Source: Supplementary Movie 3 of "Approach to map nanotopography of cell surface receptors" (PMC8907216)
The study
The authors develop a way to map receptors in 3D on the surface of T cells by single-molecule localization microscopy. Cells that grow in suspension must first be held on a glass coverslip, so they compare coatings: glycine, poly-L-lysine (PLL) and, for cell mobility, serum.

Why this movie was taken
It belongs to a set of three mobility movies, one per coating; this one is glycine (2 M solution, 20 min, then washed). Living Jurkat cells (a human T-cell line) in colour-free RPMI medium are seeded onto the coverslip at 37 °C, with recording started before seeding. Imaging is phase contrast with a 20x objective; there is no fluorescent marker, and grey levels show optical contrast only. Single panel with black borders at the sides; no clock or scale bar visible in the frames supplied. Total time is stated as 15 min; the stated rates (20 fps acquired, 75 fps played) do not clearly match the file's frame count, so time per frame is uncertain.

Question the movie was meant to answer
How do the cells behave, in position and in shape, on this coated surface over time?

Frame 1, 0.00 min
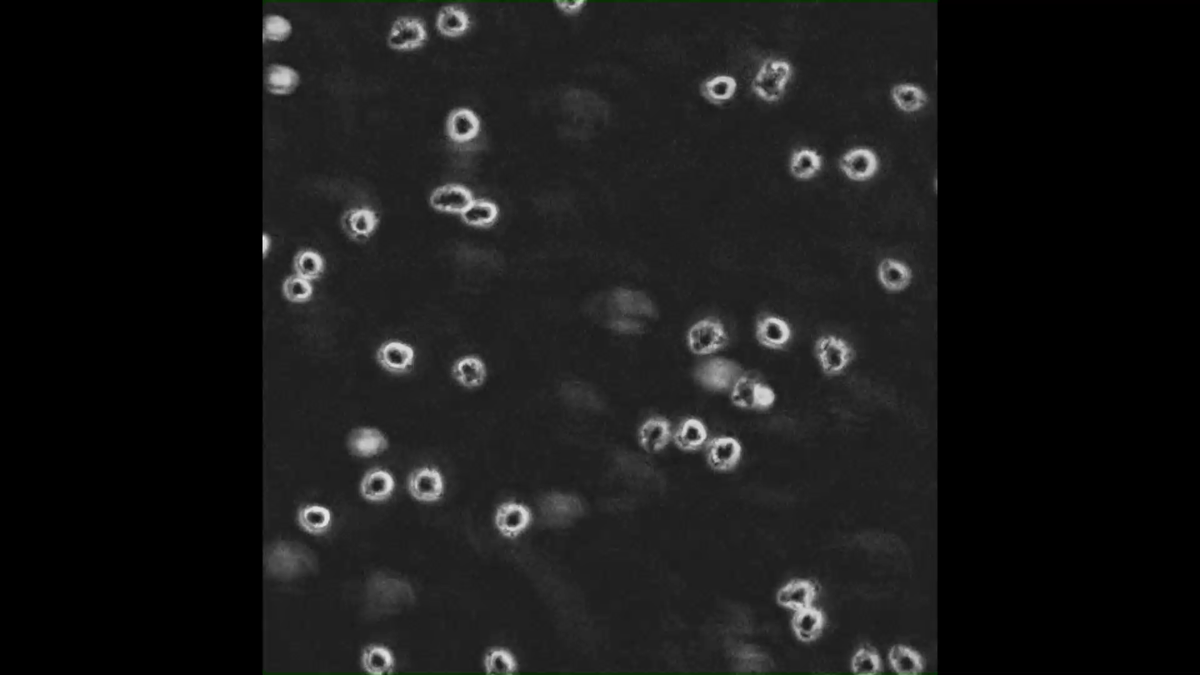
Jurkat cells are leukaemic T cells that grow in suspension. A contractile actin cortex under the membrane keeps each one nearly spherical, and, as other work shows, microvilli and folds cover the surface and carry many of its receptors. Without an integrin ligand or receptor trigger they have little reason to spread, so a coating must hold them. PLL does this by attracting the negatively charged cell surface. Glycine is a small molecule with no net charge at neutral pH and no known adhesive motif, so any grip here probably comes from weak, nonspecific contacts. The experiment asks whether that grip stops cells drifting or crawling, and whether it leaves their shape intact.

The population is still settling. Although recording began before seeding, about thirty cells already lie near the focal plane at the glass, while several blurred bodies are cells still suspended above it. Most settled cells are compact, with a strong phase halo around a darker interior, as expected of thick, rounded cells that have not flattened. A few are oval or have uneven outlines, so the cortex is not uniformly smooth. Several cells touch in pairs, either clumped or recently divided; one frame cannot distinguish these, nor show which cells are truly attached.

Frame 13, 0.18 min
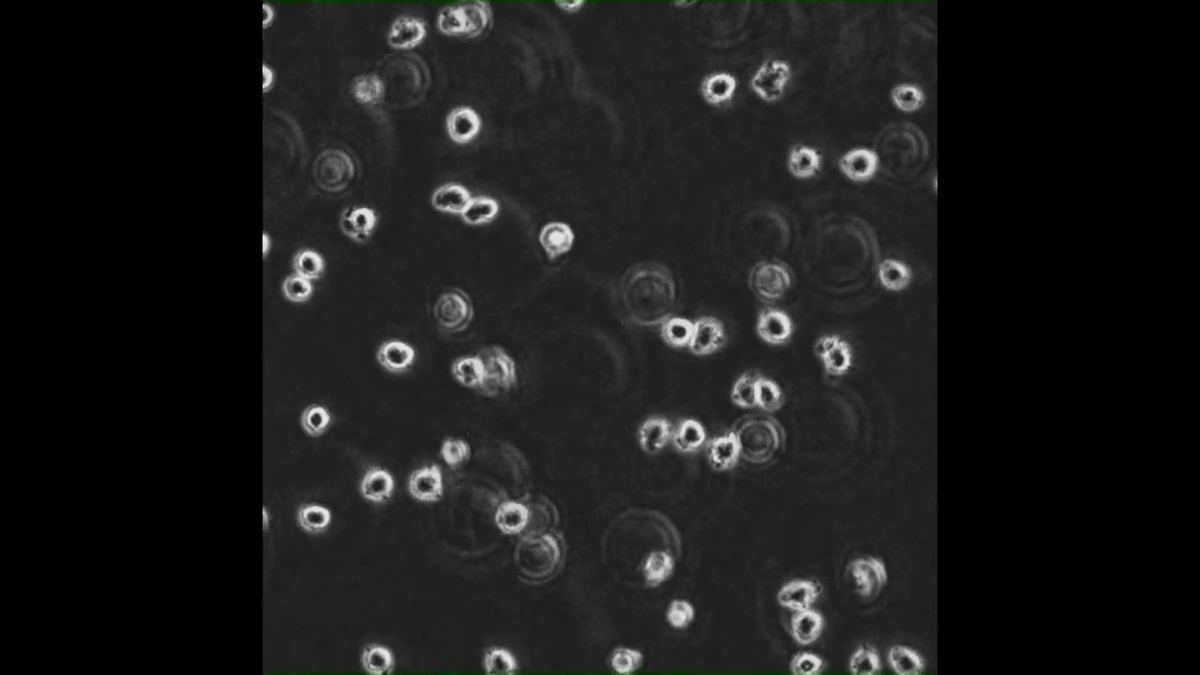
The surface is recruiting cells by sedimentation. Suspended Jurkat cells sink and ride a shared current toward the upper left, losing speed as they near the glass. The highest, most blurred cells travel fastest, as expected of flow dragged to rest at a wall. Crawling would not give every cell one heading, and T cells usually crawl far more slowly than this, if the labelled times are roughly right.

Cells already down barely shift while others stream over them, so something holds them against this weak flow, though this does not show adhesion is strong. One newcomer keeps gliding as it comes into focus, perhaps before it has a firm grip. Another passes over the edge of a settled cell and stops against it. At least some touching pairs therefore form by landing, not division.

Landed cells show no spreading. A few outlines become more lobed or angular, probably from cortical blebs or ruffles, although overlapping cells could mimic some of this.

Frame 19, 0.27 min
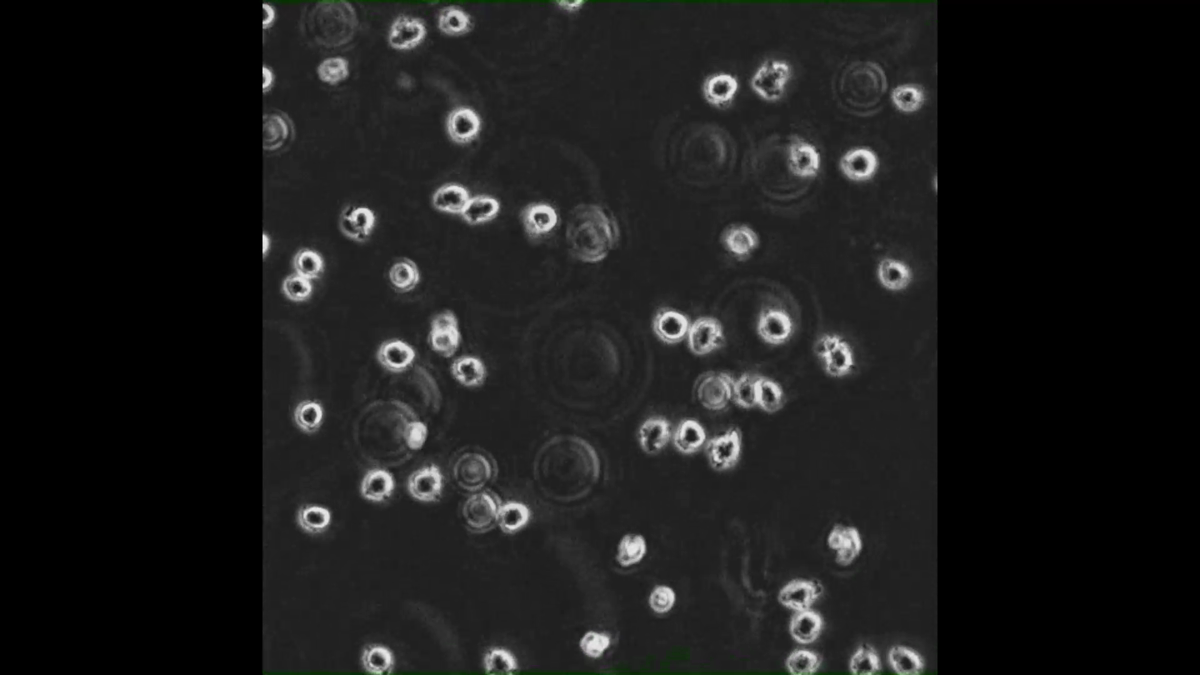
Capture by the glass is gradual: Jurkat cells sink, slow and stop, and flow carries them until contact holds. One newcomer near the centre takes progressively shorter steps as it comes into focus and gains the dark interior and sharp halo of landed cells. Probably it is entering slower fluid at the wall and beginning to make weak contacts; slowing alone cannot separate the two. Other cells near focus still glide, so reaching the glass layer does not bring instant arrest.

Cell-to-cell contact is mostly a poor trap. Several drifting cells overlap settled ones and then move on, leaving them in place, so these overlaps were passing encounters, perhaps without touching. An exception is the newcomer that came up against a central resident: it slides about another quarter of its diameter and then stops beside it, so this pair formed by landing, though its own grip on the glass may have stopped it.

Landed cells stay compact, with no flattened margin. Glycine is holding many against this weak flow without visibly triggering spreading, at least this early.

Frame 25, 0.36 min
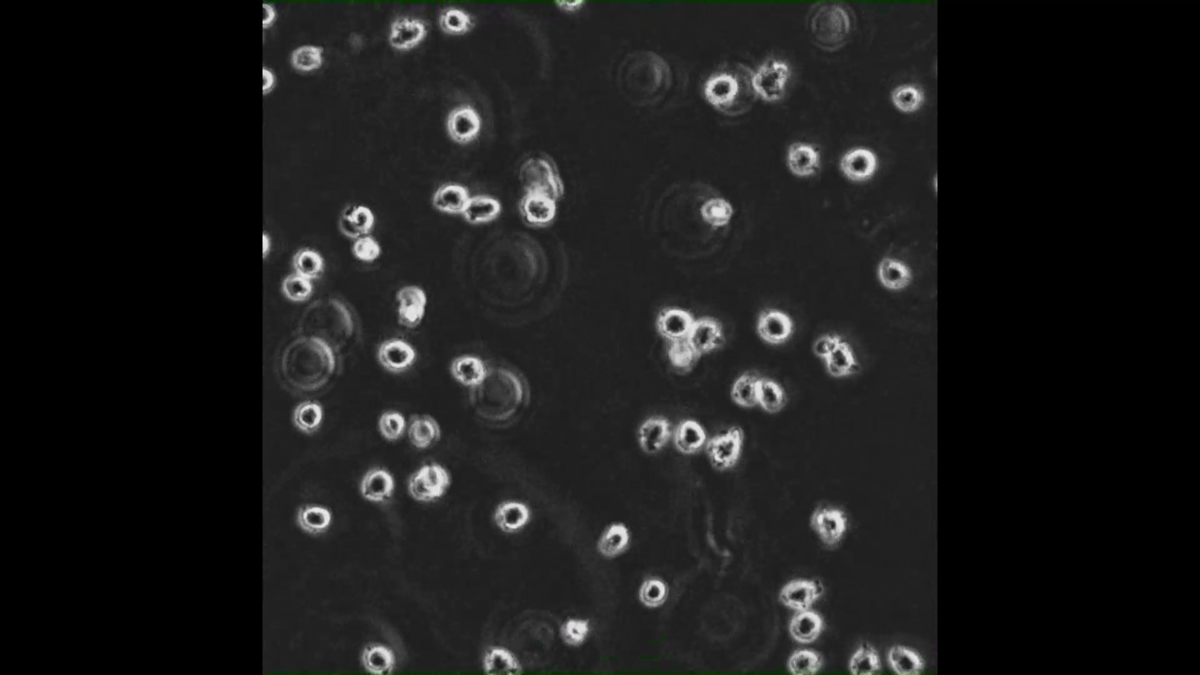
Jurkat cells keep arriving, and the first phase of holding is slippery. Several newcomers take on the sharp halo and dark interior of settled cells while still sliding with the current, in shortening steps. One cell near the centre, already in focus, creeps about a third of its diameter as its neighbours stay put. Probably its few weak contacts slip or let it roll before enough accumulate to hold it; slow wall flow without contact could look similar.

Some pairs exist before capture. One doublet drifts as a unit, its two cells staying joined, so it is either a suspension clump or recently divided sisters. Elsewhere, one drifting cell reaches the edge of a settled cell and another comes up against a settled pair, but earlier encounters suggest these contacts may not last.

One settled, irregular cell now shows a distinct small round lobe, possibly a cortical bleb or an adhering fragment. Most settled cells hold position and remain compact, with no sign of spreading.

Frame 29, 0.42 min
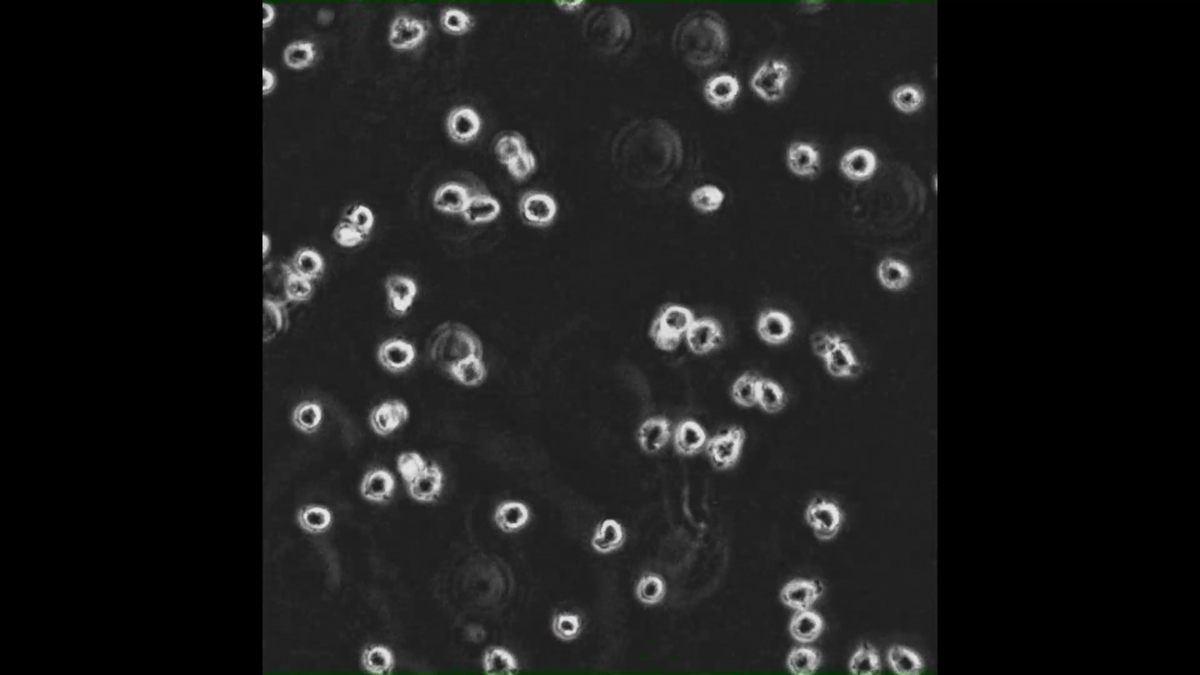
Neighbouring cells act as obstacles rather than anchors. Two in-focus newcomers that had come up against settled Jurkat cells, one at a single cell and one at a central cluster, slide around their neighbours' edges toward the left, downstream side instead of stopping. Their partners stay put, so the glass grip outlasts this weak push. Low-level adhesion between cells or simple steric blocking could both produce this pivoting. Another newcomer passes over a settled cell and emerges beyond it, and a higher one sweeps across its neighbour faster, again without dislodging it.

The drifting doublet sharpens and stays joined while travelling, so its cells are probably coupled. Other newcomers near focus creep only a fraction of a diameter. One looks notched where it was oval, perhaps because an uneven cell is rolling, though cortical reshaping is possible.

The irregular settled cell keeps its small lobe, now dimmer, in the same place, so the lobe is attached and not a passing body; a bleb and a bound fragment remain equally possible. Landed cells still show no spreading.

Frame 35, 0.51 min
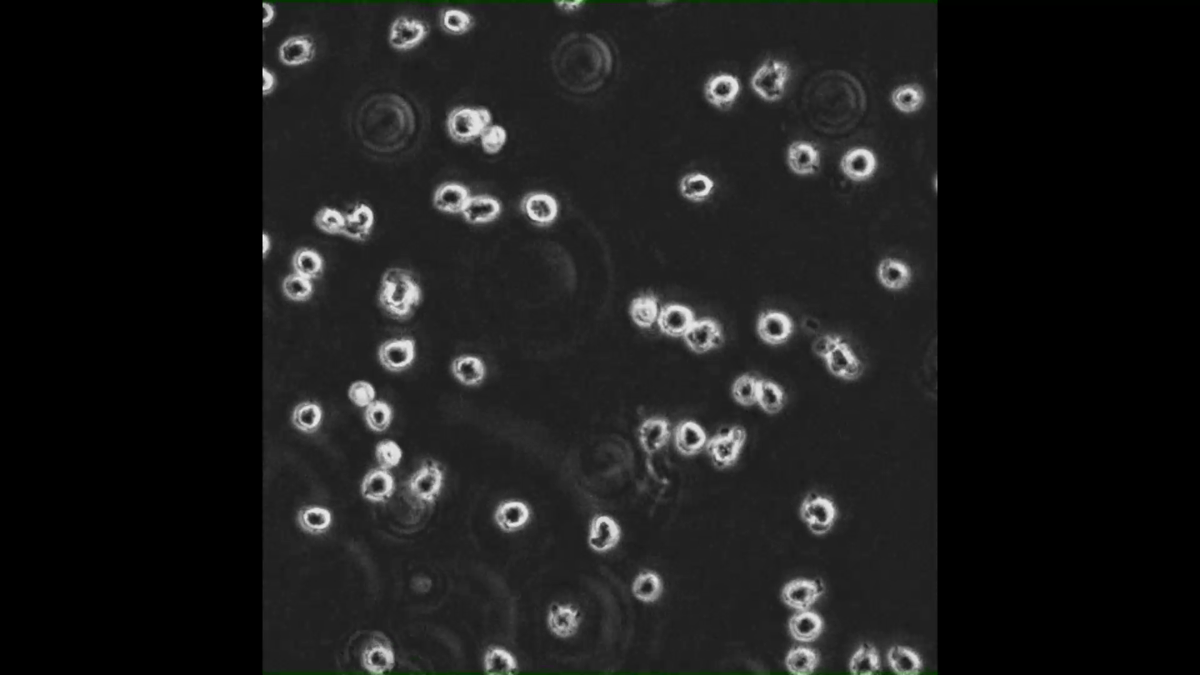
Jurkat cells are still being captured slowly by the glass, and those already held withstand repeated encounters with drifting ones. The doublet stays joined and its leading cell now overlaps a settled cell, which holds its place. A suspended cell moves on from one settled cell and ends over an irregular one, again without carrying either away.

Newcomers still slip around their neighbours. At the central cluster and at a pair on the left, each ends beside its settled partner on the downstream side. Another slides off one neighbour and reaches the next, so cell-to-cell adhesion is probably weak.

Beside the lobed end of the irregular right-hand cell, a small dark body separates and drifts slowly downstream while the lobe itself stays. It is either a fragment shed by that cell or debris brushing past.

The isolated newcomer right of centre gains a dark interior while its steps shorten, repeating the gradual arrest seen before. Several focused cells creep slightly the same way, fitting flow-driven slip or rolling better than independent crawling. Some outlines become notched or spiky, by rolling or cortical activity, but no cell spreads visibly.

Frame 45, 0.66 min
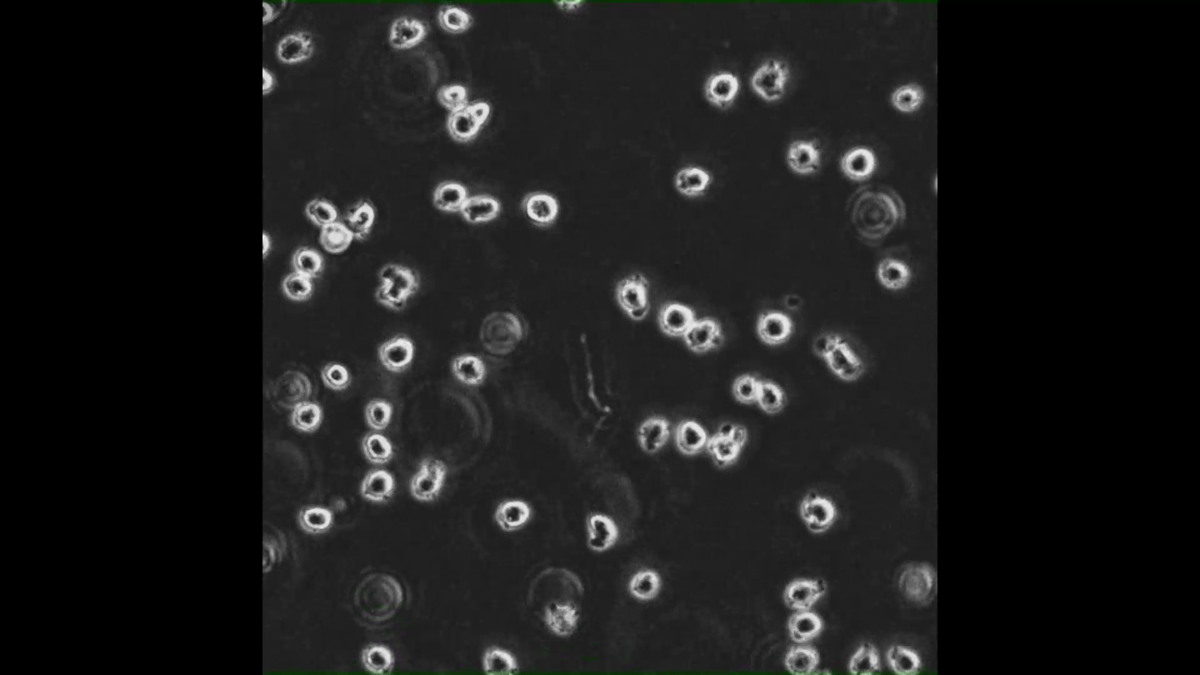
Contact with the glass, more than contact with other cells, is still deciding which Jurkat cells stop. The drifting doublet ran onto a settled cell that did not give way; its members swung around that cell's edge and now sit against its upper and right sides. One looks teardrop-shaped, perhaps deformed or partly hidden by overlap, and whether the pair remains joined is unclear.

Neighbour contacts keep failing. On the left and at the central cluster, newcomers detach from settled partners and slide downstream; the left one gains a dark interior, while the central one slows almost to a stop. The suspended cell over the irregular cell moved on and has come up against a nearby pair. That pair has parted, but its left cell was already slipping before the newcomer arrived, so it was probably carried by flow rather than pushed.

Another newcomer stopped early in a column of settled cells. Most older residents hold position, and none has visibly spread. Phase contrast shows the outline of the cell body and not its contact with the glass, so fine contacts underneath, or any activation, would go unseen.

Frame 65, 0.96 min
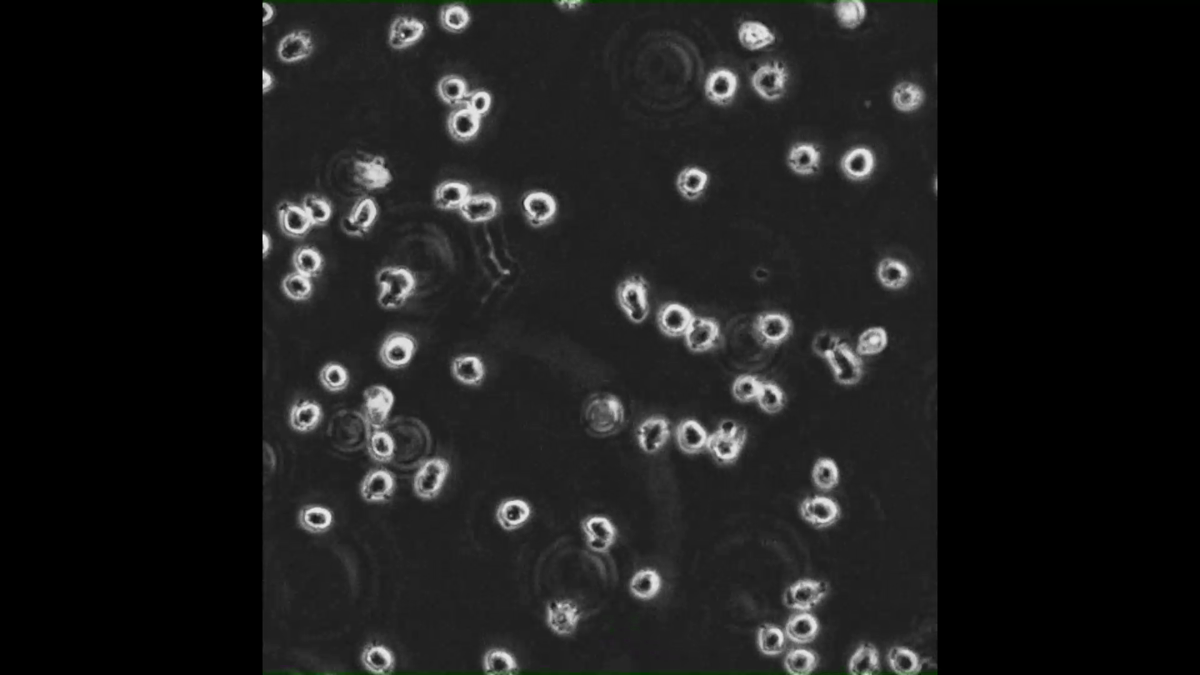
Passing over or around a neighbour is now the usual route to the glass, and resident Jurkat cells hold through it. The bright newcomer in the left cluster slid across its settled partner, came out on the downstream side and gained a dark interior. Another did the same at the lower-right column. One rounded the edge of a nearby resident and now sits in focus beyond it, while a higher cell slid off the angular cell near the top and kept going. A thin, probably non-cellular strand drifts the same way, so fluid flow rather than crawling explains the shared heading.

The doublet's two cells have stopped around their resident. The teardrop member now looks round and separate, so its earlier shape was probably overlap or tilt.

Some residents change shape without travelling: the irregular left cell opens a deeper notch, and the bean-shaped lower-central cell shows a rearranged lobe. Local cortical contraction is likely, though turning in place could contribute. None spreads visibly.

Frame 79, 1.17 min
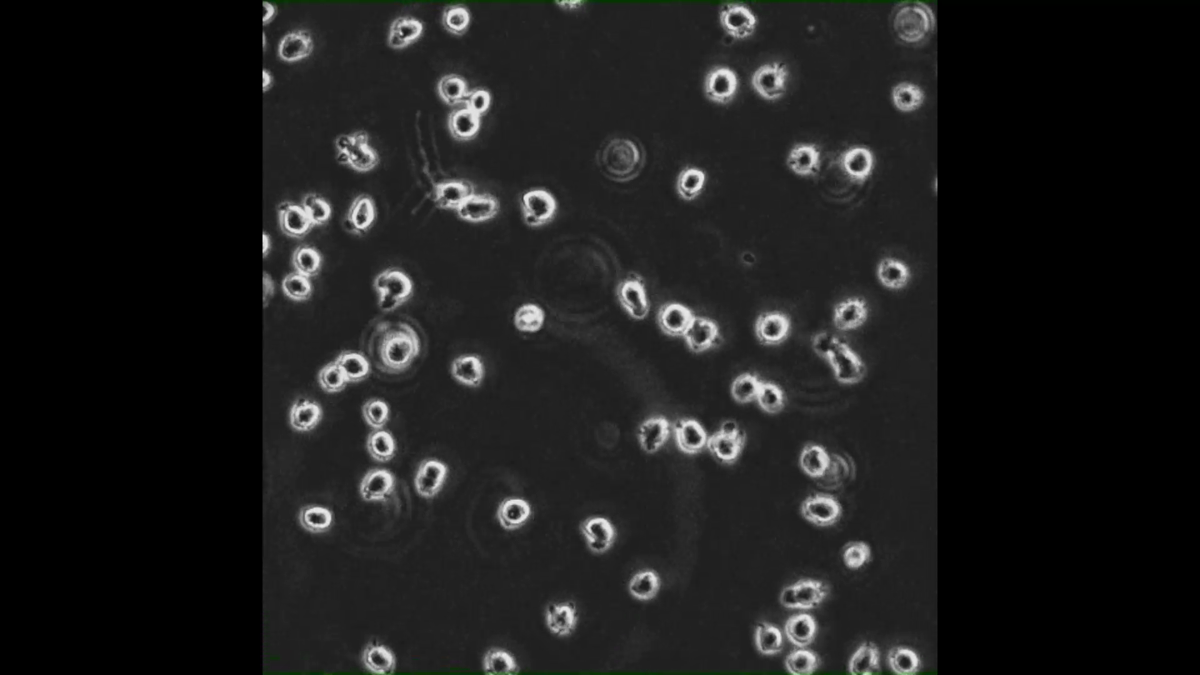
Jurkat cells keep moving from drift to arrest, usually after slipping past a neighbour. The bright cell near the top gained a dark interior and stopped, while another slid off the elongated resident at right and halted in focus a short way downstream. On the left, a newcomer crossed one resident, uncovering it still in place, then lodged against the next. That contact may be only a pause, as earlier pairs parted. The isolated bright central cell sharpens but still glides in shortening steps, so nearing the focal plane precedes arrest.

Residents also hold while the strand passes over a pair and suspended cells cross others, though one lower-right cell creeps from its neighbour, so grip varies.

The upper-left newcomer resolves into a body with several rounded lobes, suggesting blebbing where membrane detaches from the actin cortex; attached small cells or fragments could look similar. The irregular left resident's notch opens into a C shape, probably by cortical remodelling or turning. No cell visibly spreads.

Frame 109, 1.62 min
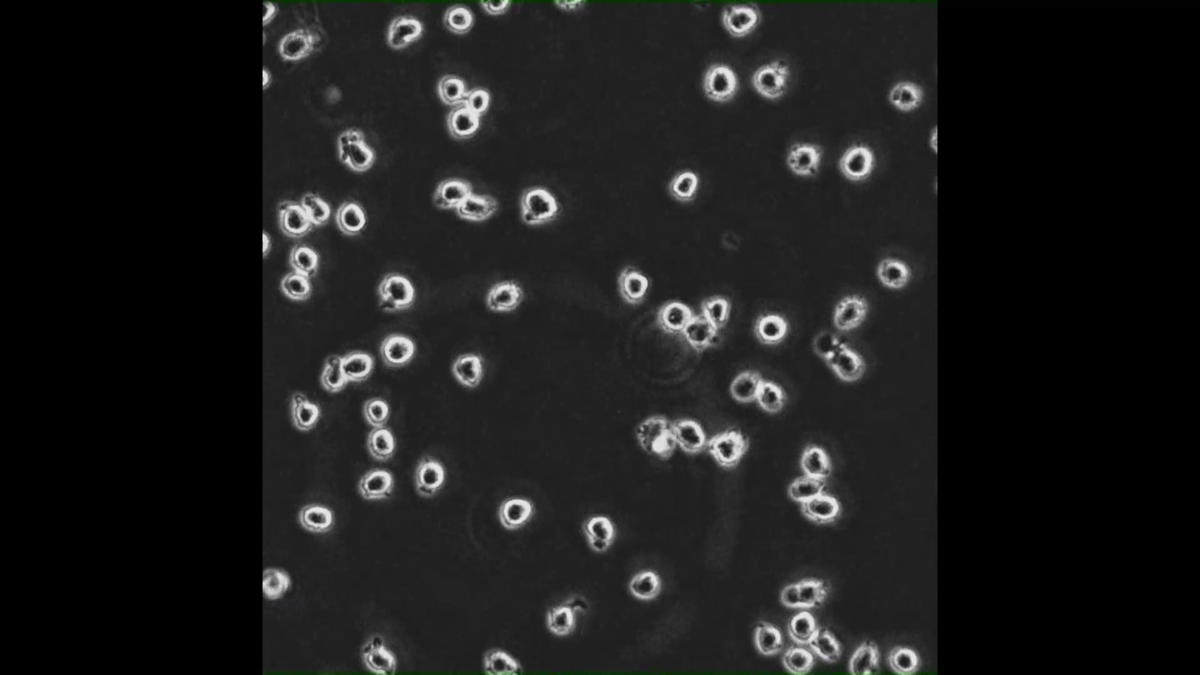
Jurkat cells are still filling the glass, and several now come to rest beside neighbours. One newcomer crosses the right-hand pair, then slows into focus against the upstream side of the central cluster. Another passes over a lower-right resident, emerges downstream and halts in the gap before the next. Steric blocking may help weak glass contacts arrest them, although earlier pairs parted. Neighbours are not required: the isolated central cell gains a dark interior and stops alone. One late arrival still overlaps the left cell of the lower-central row.

Residents hold position while their surfaces remodel. The irregular left cell's notch largely closes, the elongated central cell becomes rounder, and the lower-central row's right cell loses its upper lobe. Reversible cortical contraction and bleb retraction probably contribute, though cells turning could mimic some of this.

Near the bottom, one spiky cell gains a dark, halo-poor projection, perhaps a thin protrusion or attached debris. Overall, cells remain compact: glycine slows displacement without freezing shape.

